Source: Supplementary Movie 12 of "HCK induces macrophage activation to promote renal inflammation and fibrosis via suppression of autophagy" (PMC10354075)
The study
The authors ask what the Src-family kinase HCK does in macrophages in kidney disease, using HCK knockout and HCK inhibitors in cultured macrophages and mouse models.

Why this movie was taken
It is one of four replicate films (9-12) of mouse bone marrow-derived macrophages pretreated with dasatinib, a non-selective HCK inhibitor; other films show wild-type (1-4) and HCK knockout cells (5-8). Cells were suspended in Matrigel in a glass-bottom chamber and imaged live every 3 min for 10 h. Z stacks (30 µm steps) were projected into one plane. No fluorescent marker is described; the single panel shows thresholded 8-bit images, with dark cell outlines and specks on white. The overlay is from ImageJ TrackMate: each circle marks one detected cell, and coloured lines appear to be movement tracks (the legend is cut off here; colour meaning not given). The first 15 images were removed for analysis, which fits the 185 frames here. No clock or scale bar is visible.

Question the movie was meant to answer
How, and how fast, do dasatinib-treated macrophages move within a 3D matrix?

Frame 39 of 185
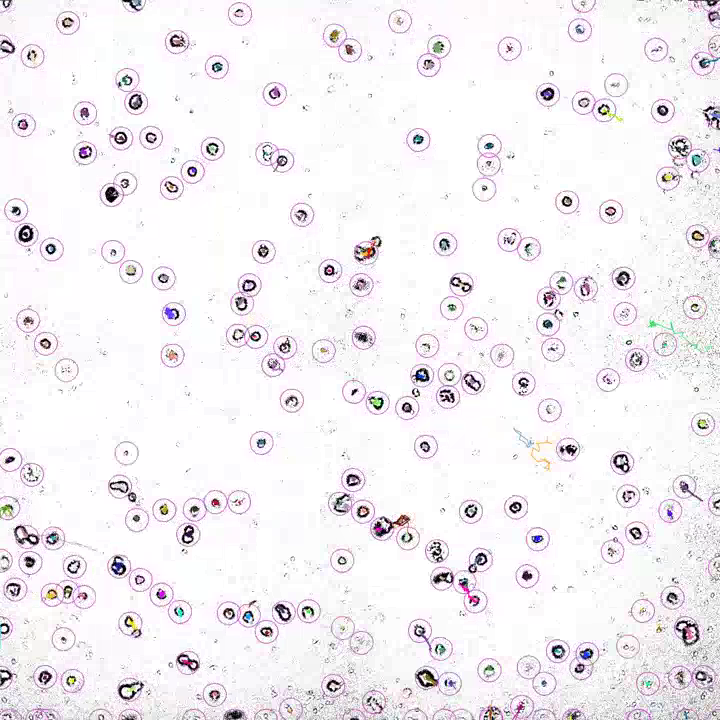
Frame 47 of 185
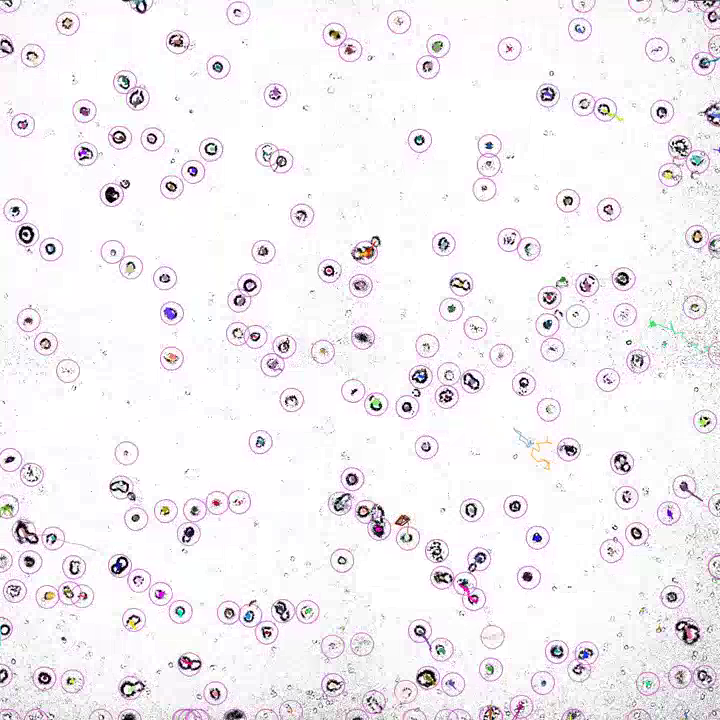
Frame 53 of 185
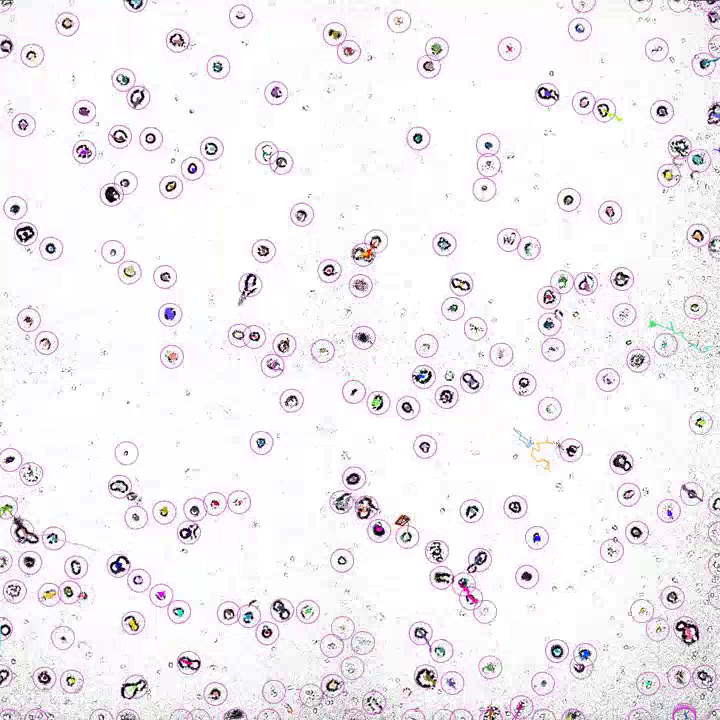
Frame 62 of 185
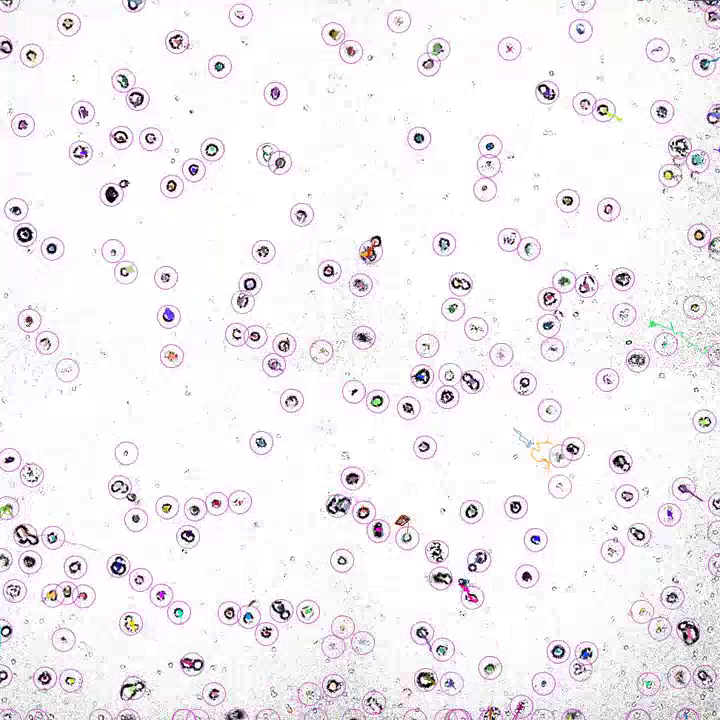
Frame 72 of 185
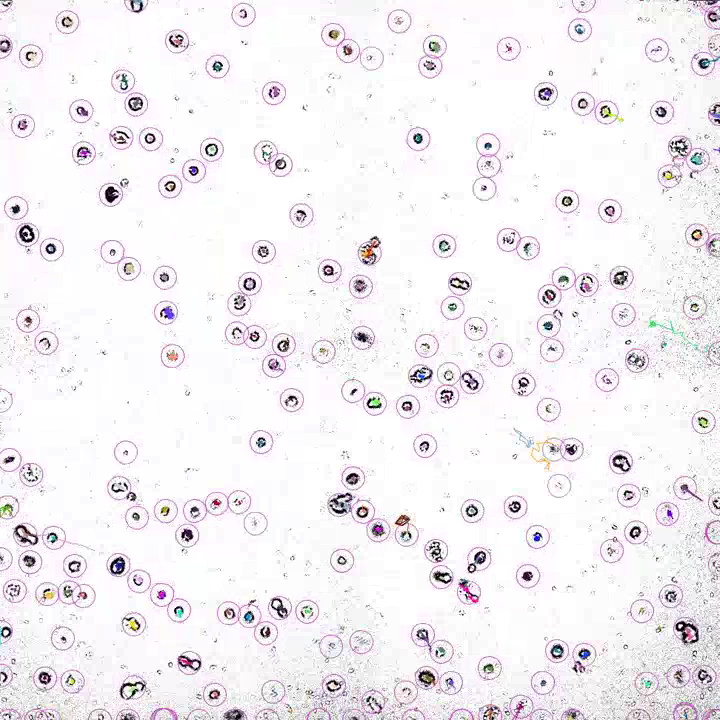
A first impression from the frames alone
The drawn tracks omit important parts of the clearest journeys. The track at the large traveller's original pocket stays a small local figure and no comparable line follows its trip along the row. The faint cell is represented by two differently drawn tracks at its early sites, but its later passage to the rounded neighbour (about 121-148) has circles in some frames and no obvious drawn path. Inference: detection loss and merging with neighbours could preferentially remove the most motile episodes, while still round cells are followed well. That would bias speed and persistence low, possibly differently between conditions if clustering or contrast differs.

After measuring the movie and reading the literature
Tracker drops parts of two macrophage journeys
In this film the drawn tracks miss the trip of one large macrophage squeezing past its neighbours and the last part of one faint cell's trip, but these are two cells in one film, and sampled fast cells in clear view mostly stayed circled, so a general downward bias in speed is not shown.

What could not be tested comes first: I had no TrackMate export and no raw images, and nobody has manually linked all twelve films. The cause below is therefore inferred, and no effect on the group result is shown.

What is seen concerns two cells in one film. A large macrophage leaves its pocket at about frame 36, slides past one round cell and then another, and joins a clump by about frame 60. It has a circle of its own in about 2 of 23 frames of this passage; otherwise the circle belongs to the neighbour or the joint outline. No drawn line follows it.

A faint cell is circled in pieces. Its positions retrace the orange track for frames 77-94 and the blue for 97-113. In 95-96 the cell is barely visible and has no circle. After 113 the circles form unbroken runs of 7, 9, 1 and 1, and no line is drawn there. All these runs are below the paper's minimum of 12.28 spots.

The likely cause is loss of detection through faintness and contact, followed by the short-track filter. One measurement goes against the simple account: the one-frame gaps after 113 and 121 span about 17 and 22 um, and the stated 30 um, two-frame gap closing should have joined them. A shorter gap at frame 88 was joined. The true link limit or my scale may differ.

The wider claim, that motile episodes are preferentially lost and speed is biased low, is not supported. My relinking suggested it in four films, but the losses were mostly my own errors: about 10 of 12 isolated fast events here and 11 of 11 in a knockout film were still circled. About 5-6 of 14 sampled slow losses were real, so still cells are not always followed well either. The direction of bias is open too, since cells below 1 um/min were omitted and neighbour hops add false speed. Fig. 3F runs from about 1 to about 10 um/min, the cut-off and the linking cap.

The paper does not discuss these losses in the text, Fig. 3, supplement, peer review or Reporting Summary passages I read. Huth et al. 2010 already describe swaps in the fastest cells and displacement lost after track deletion. This is an ordinary tracking limit, documented here in two cells.

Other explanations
1. Lines exist but are hidden or very pale (about 10%). Against: no colour or darkness along either path. For: I have no export.
2. Motile cells are lost preferentially in general (about 15%). For: raw relinking gave losses per frame of 1.1% (<0.5 um/min) against 7.1-8.5% (>2 um/min) in this film, rising in all 4 films. Against: by eye, most of 14 sampled fast 'losses' were my own false ring peaks. Among isolated fast cells, about 10 of 12 events here and 11 of 11 in Movie 5 were still circled. About 5-6 of 14 sampled slow 'losses' were real: faint or touching still cells blink out too. I withdraw the trend.
3. Errors raise rather than lower speed (about 25%): cells below 1 um/min are omitted, and hops between neighbours add false steps. The cut removed 52-89% of my relinked tracks and moved means from 0.66-1.16 to 1.45-1.79 um/min, but this uses the same faulty relinking.
4. The faint path is not one cell (about 20%): nothing is visible in 95-96, and circles in 119, 123, 127 and 131 lean on static debris at (514,456).

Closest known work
Nearest, opened: PMC2858025 (Huth 2010). Automated tracking of Panc1 cells; swap errors were highest for the fastest cells, and deleted tracks lose all later displacement. Same: the kind of failure. Different: other cells and software, DIC video, compared with manual truth, with no significant net error in mean displacement. Left as new here: only the documentation of two cells in this film.
PMC10079262 (celltrackR, opened): tracking errors and cell-based averages can bias migration statistics; general.
PMC7670479 (StarDist with TrackMate, opened): nothing on lost movers in the passages read.
PMC12656555 (abstract only): says TrackMate and others show identity switches and fragmentation in fast flow.

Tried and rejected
Loss rate against speed from my own ring detection and linking in four films: rejected after eye checks. Count of large steps that return (204 of 666 here): same flaw, not used. First reading that the blue track ran to 118 and that 118-119 was the failed link: rejected by the colour measurement. Pale hidden tracks: looked for, not found.

